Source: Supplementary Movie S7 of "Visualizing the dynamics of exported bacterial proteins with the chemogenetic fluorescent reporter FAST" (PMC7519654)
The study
The authors fuse FAST, a small protein tag that makes an added dye (fluorogen) fluoresce when it binds, to bacterial surface proteins, and test whether it can be used to follow them in live cells.

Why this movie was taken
It is part of a set in which growing bacteria are exposed to drugs against the cell wall machinery. Here E. coli carrying intimin-FAST (the intimin anchoring module, designed to sit in the outer membrane, fused to FAST) grow in LB with 1 µg/mL A22, which blocks polymerisation of the actin-like protein MreB. Cells came from a late exponential culture. Left: TIRF fluorescence (green), exciting only about the first 200 nm above the coverslip; green reports FAST bound to HBR-3,5DM (20 µM), a membrane-permeant fluorogen, so tagged protein inside the cell can also contribute. Right: brightfield of the same field, cells bright on grey. One frame every 3 min; printed clock 00:00 to 00:39 (read as h:min). Scale bar 5 µm.

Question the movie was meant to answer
How do cell shape and the distribution of intimin-FAST signal behave over time in this dose of A22?

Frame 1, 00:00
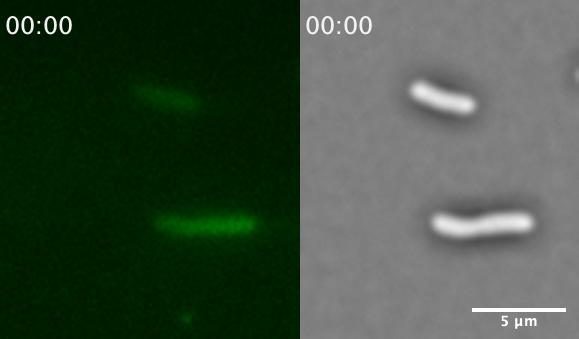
Each E. coli cell holds its rod shape through its peptidoglycan wall, which lies between the inner and outer membranes. Short MreB filaments under the inner membrane normally steer the elongation synthases (RodA and PBP2) around the girth, so the side wall lengthens at constant width, while FtsZ organises division separately. A22 binds MreB and stops it polymerising; in other work, 5 µg/mL left growth rate unchanged for at least an hour, while cells began to shorten at once and to widen after about 15 min (PMC12528386). The movie asks whether this lower dose also changes shape, and whether intimin-FAST, exported through Sec and inserted by the BAM complex, changes its distribution.

Both cells are still rods with rounded poles, about 3.7 and 5.5 µm long and 0.8-0.9 µm wide, so any loss of MreB has not yet altered the wall visibly. The longer cell is gently bent and narrows by about a fifth near its middle, probably an early constriction, so it is likely nearer division; the shorter one has no waist. Intimin-FAST signal runs along the whole length of both, slightly uneven in the longer one and with no dominant polar focus. The shorter cell is about 2.5 times dimmer, especially toward one end; it may express less, or lie farther from the coverslip, beyond TIRF reach. The signal alone cannot separate surface protein from internal protein.

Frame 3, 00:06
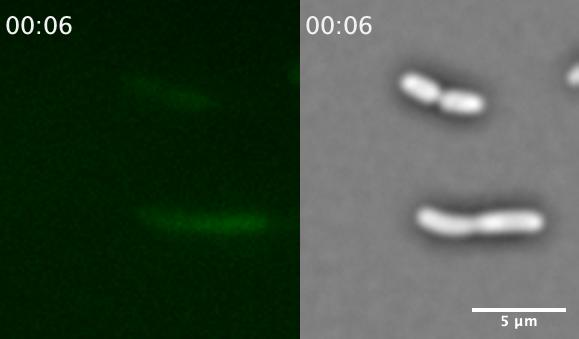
Both cells keep growing under A22, and at least one clearly proceeds to division, so this dose has not stopped wall synthesis or the FtsZ-led divisome. Each lengthens by about a quarter in 6 min (to about 4.7 and 6.8 µm), at or above the rate expected even for fast growth in LB; settling flat could add length, or the real intervals may be longer than the printed 3 min. The shorter cell goes from no visible waist at 00:03 to a sharp midcell pinch at 00:06, leaving two short rods slightly angled to each other, which is also very quick for building a septum. FtsZ-guided septal synthases, chiefly PBP3 and FtsW, are probably making the new poles; whether the cytoplasms have separated is unresolved. The longer cell's waist deepens to about a third of its width by 00:03 and then holds, so the shorter cell has overtaken it. The shorter pair looks about a sixth broader than at the start, but focus could explain this.

Intimin-FAST signal roughly halves in both cells, mostly by 00:03, without gathering at either division site. Dilution by growth is too small to explain the drop. Non-growing cells in the companion movie at 100 µg/mL A22 fade as well, so light damage probably contributes here, alongside any lost TIRF contact. The longer cell's signal now fades toward one end, perhaps because that end has lifted.

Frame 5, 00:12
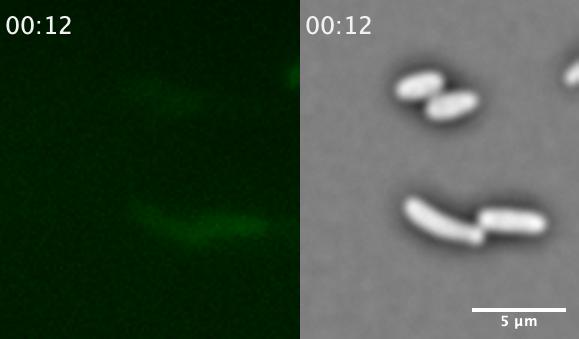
Both dividing cells now come apart as daughters, so under A22 the divisome's work goes through to late separation. The connected pairs barely change until 00:09, then both shift sharply by 00:12. The shorter daughters swing from end to end into a staggered, side-by-side position, and the longer pair slips out of line at its junction. Probably amidases cut the last shared septal peptidoglycan while Tol-Pal draws in the outer membrane, and growth pressure pushes the freed poles past each other. Both pairs jump together while cell area rises by about a fifth, after only about 5% in the step before. That fits a real gap longer than the printed 3 min better than two coincident snaps, although a shared mechanical nudge could also move both, so the speed of separation is uncertain.

The longer cell parts at the waist it had carried since early on. Its daughters, about 4.8 and 3.7 µm, remain rods, one curved. The short daughters are now about a third wider than their mother was at the start (roughly 1.07 against 0.8 µm), which would fit early loss of girth control, though focus may add to it and they are not round.

Intimin-FAST signal dims further, follows the rearranged bodies and forms no clear focus at the new poles.

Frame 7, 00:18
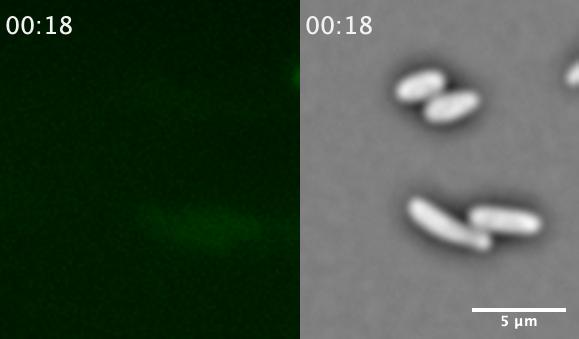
The daughters keep growing, but little in this interval: each gains only about 4-8% in length over 6 min. This should not be read as A22 starving the elongation machinery. All cells pause together straight after a step in which they all gained about a fifth in area, a stop-and-go pattern that points to uneven real intervals between frames. In other work even 5 µg/mL A22 left growth rate unchanged for the first hour (PMC12528386). The short daughters (about 2.7 and 3.0 µm) stay fuller than the founder rods, near 1.1 µm wide against 0.8 µm, which would fit new wall going in with less guidance around the girth, but they widen little further here. The longer daughters remain clear rods.

The longer pair slides steadily further past its junction, the straight daughter now lying partly alongside its curved sister. Their new poles are therefore probably free, with growth and adhesion shifting the cells; the short pair barely moves.

Intimin-FAST signal is nearly lost from the short pair and only a diffuse glow over the longer pair, too blurred to report membrane distribution.

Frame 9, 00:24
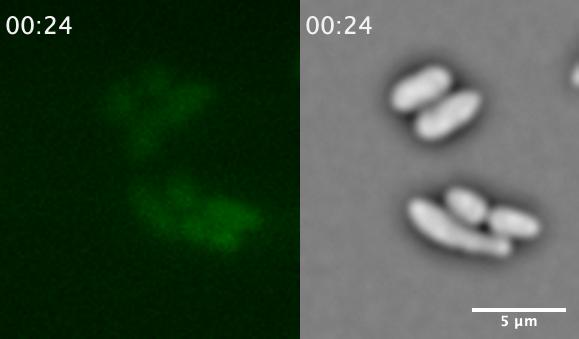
A22 has still not halted division: the straight daughter of the longer pair splits near its middle between 00:21 and 00:24. It reached about 4.3 µm as a rod with only a slight central narrowing, then appears as two short, angled cells, roughly 2.2 and 2.6 µm. A constriction could have been hidden by blur, so the visible step may be late separation, like the earlier snap. Its curved sister reaches about 6 µm without clear midcell pinching, so the sisters' division cycles are out of step. Its one slimmer end could mean uneven wall growth or tilt.

The short daughters lengthen by over a quarter and slide more nearly parallel. They are now about 1.25 µm wide, roughly half as wide again as the founders, but remain rods; a focus shift could add some of this width.

Intimin-FAST signal rises over both groups by 00:24 while still blurred, so refocusing is not an obvious cause; closer contact or new synthesis could contribute. Over the upper pair it forms four patches around a darker centre, faint at 00:21 and plain at 00:24. One patch reaches toward the lower group, where brightfield shows no cell. The fluorescence therefore seems to catch a later cell arrangement than the brightfield beside it, and the printed times of division may not be exact. The signal cannot be placed in the membrane.

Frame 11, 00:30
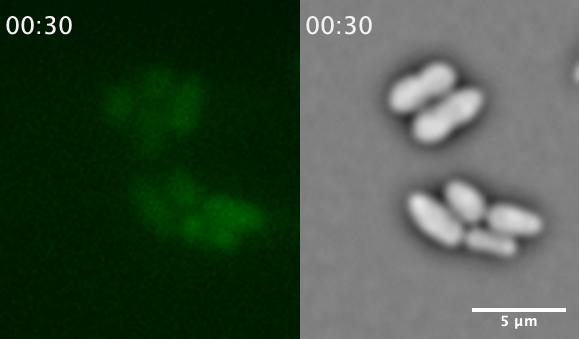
The divisome keeps working under A22, and the curved sister now divides, soon after the straight one. A cleft appears by 00:27 and opens by 00:30, leaving a stout daughter of about 3.5 µm and a clearly slimmer one of about 2.7 µm. The cleft falls close to where the mother narrowed, so each daughter keeps the width of its half. The slim cell, about 0.75 µm across, is close to the founders' width, so it may have kept its girth while its stout sister (about 1.3 µm) widened. Patchy loss of MreB guidance could do this, though a stable tilt remains possible.

The two short daughters, now about 3.7 and 4.1 µm, begin to narrow at midcell by 00:27 and pinch clearly by 00:30. They became visible as separate lobes around 00:06 on the printed clock, but that clock does not agree between the two panels, so a cycle time cannot be read from it. Width is changing while growth and division continue. The straight cell's daughters stay plump, but not spherical.

Intimin-FAST signal keeps almost the same layout as at 00:24, with four patches over the upper pair, while brightfield still shows two pinching rods. Two bright patches also lie near the single slim cell, which may mean it has already divided in the fluorescence view. Any enrichment at the new poles cannot be distinguished from overlapping neighbours.

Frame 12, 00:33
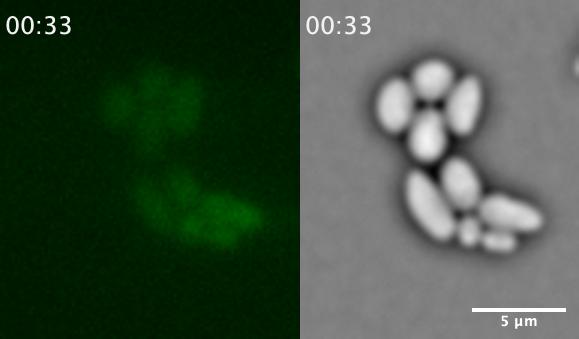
The divisome carries three divisions through to visible separation. Both pinched upper cells resolve into two daughters each, and the four fold into a diamond, as expected when amidases cut the last septal wall and growth pressure hinges sisters apart. The speed of that fold is not measurable: intimin-FAST signal had shown the four-patch layout since 00:24, about 9 min earlier, and the cells gain about a quarter in area in this one step. The panels are out of step, and the brightfield interval was probably longer than 3 min.

The slim daughter also splits, into two cells of under 2 µm, only 3-6 min after appearing by the printed clock. A second septum may already have been forming before it parted from its sister, but the uncertain interval weakens this and gives no firm sign of misplaced division; their DNA content is unknown. Both keep roughly the founders' width.

The other cells are now about 1.25-1.5 µm wide, against 0.8-0.85 µm at the start by the same measure, and one is nearly round, though it may be tilted upright. Widening across seven of nine bodies strengthens the case that A22 weakens MreB's control of girth while growth continues. Intimin-FAST signal barely changes and remains too blurred to place in the membrane.

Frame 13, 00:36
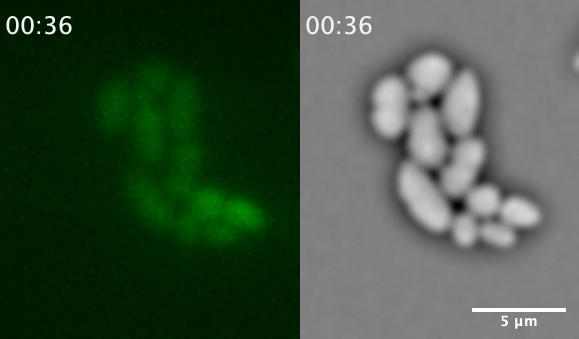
The divisome is now cutting cells that are short and wide. One daughter of the straight cell, about 3.2 µm long at 00:33, splits into a nearly round cell of about 1.6 µm and a short oval one. Its sister swings into the space beside the upper group and narrows by about a quarter near its middle. The leftmost upper cell also pinches, soon after its own mother divided. Either FtsZ rings assembled before the previous separations finished, or more time passed between frames than the clock prints. Wider cells may also reach division volume at a shorter length, while weakened MreB-directed elongation adds less side wall; nutrient-driven size reduction is an alternative. Cell area grows by no more than about a tenth while the group rearranges strongly, so this step is mainly division and shoving.

Of the other upper cells, the right-hand one lengthens and tapers and the lowest becomes pear-shaped, supporting uneven girth control, though tilt or an early constriction could contribute.

Intimin-FAST signal rises by about half over both groups, separates better into cell-shaped patches and is strongest over the just-divided pair. Sharper focus or closer contact explains part of this, and added protein could explain part; no septal enrichment is clear.

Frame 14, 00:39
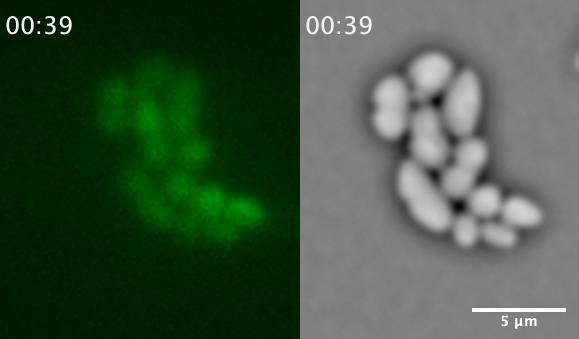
The divisome remains active under A22 as the movie ends, and several constrictions advance with no measurable growth in cell area. The straight cell's second daughter deepens its neck most, and the leftmost upper cell's pinch also deepens, leaving two lobes in each. The pear-shaped central cell now narrows between a smaller and a larger lobe, so its taper may partly have been an early constriction, and the stout cell gains a shallow, off-centre notch. Misplaced septation is possible, but uneven width or tilt could also shift the apparent site.

Ten bodies now descend from two rods. Summed length rose about 2.7-fold, while mean length fell from about 4.5 to 2.5 µm in mostly wider cells. Growth therefore continued, but was packaged into shorter, stouter cells, consistent with partial loss of MreB guidance. The founders' late cycle stage contributes to the count. Untreated colonies in a companion movie with the same dye stay packed as rods, though they came from a stationary culture.

Intimin-FAST signal rises again and resolves into separate lobes without septal enrichment. Per cell area, the upper group is now more than twice as bright as its founder was at the start and the lower group slightly brighter, so the gain exceeds recovery to the starting level. New protein is a plausible contributor alongside sharper focus and contact; membrane placement remains unresolved.

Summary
*E. coli* holds its width because MreB filaments guide side-wall synthesis around the girth, while FtsZ directs septal wall synthesis. Under 1 µg/mL A22, two rods about 0.8 µm wide, the longer already slightly waisted (00:00), kept growing and dividing. The shorter pinched by 00:06, and both founders' daughters came apart visibly by 00:12. The longer founder's straight daughter split at 00:24 and its curved daughter at 00:27-00:30. The short daughters pinched at 00:27-00:30 and formed a diamond of four cells at 00:33. Further divisions and constrictions followed, leaving ten bodies at 00:39. Summed length rose about 2.7-fold, while mean length fell from about 4.5 to 2.5 µm. Width rose progressively, by about a third in the short daughters at 00:12 and to 1.25-1.5 µm in most cells by 00:33. This fits growth and septation continuing while MreB's guidance weakens. Intimin-FAST signal lined both rods at 00:00, faded by 00:12-00:18, returned from 00:21-00:24 and exceeded its starting brightness by 00:39. These times follow the brightfield clock. The fluorescence shows the diamond by 00:24, about 9 min before brightfield, and brightfield growth comes in jumps, so the order of events is firmer than their timing.

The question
The movie answers this partly. The shape change is fairly clear: narrow rods give way to shorter, mostly wider, irregular cells, while division continues. Untreated companion colonies with the same dye remain rods, and other work finds that A22 shortens and widens cells while growth rate holds for at least an hour (PMC12528386, at 5 µg/mL). With only two founders, a differently started control, and possible tilt, the change fits A22 but is not proved to come from it. At 100 µg/mL A22 the companion cells barely grow and stay rods, so rounding needs growth. The protein distribution is less clear. Intimin-FAST signal extends along both cells at 00:00 and spans most bodies at 00:39, with uneven brightness but no consistent polar or septal focus, unlike the polar foci visible in the high-dose companion. From 00:12 to 00:33 it is too dim or blurred to map within cells. Membrane placement, and surface versus internal protein, cannot be determined with this permeant dye.

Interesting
First, the curved cell leaves a stout and a slim daughter (00:30), and the slim lineage stays near the founders' width to 00:39 while nearly all its relatives widen. Sister halves may lose girth control unevenly. Moderate confidence, since tilt could mimic this; image MreB with fluorescent D-amino acids in three dimensions.

Second, the slim daughter splits 3-6 min after appearing by the printed clock, and several short cells constrict by 00:36-00:39. Septa may start before the previous separation ends, or wide cells may reach division volume at shorter lengths. The divisions are clear, but their rapidity is not, because the panels disagree in time. Repeat with timestamped images in both channels, tracking FtsZ, DNA and cell volume with and without A22; DNA staining would also show whether the smallest cells carry chromosomes.

Third, intimin-FAST signal fades, then climbs past its start. Growing cells in both mecillinam companions also fade and later brighten, and untreated colonies brighten as they grow, whereas cells that barely grow at 100 µg/mL A22 only fade. Light damage followed by fresh synthesis would fit, and would not be specific to A22. Confidence is moderate to low because focus and contact vary. Compare membrane-impermeant fluorogen, a membrane dye and confocal stacks, with synthesis blocked in parallel.

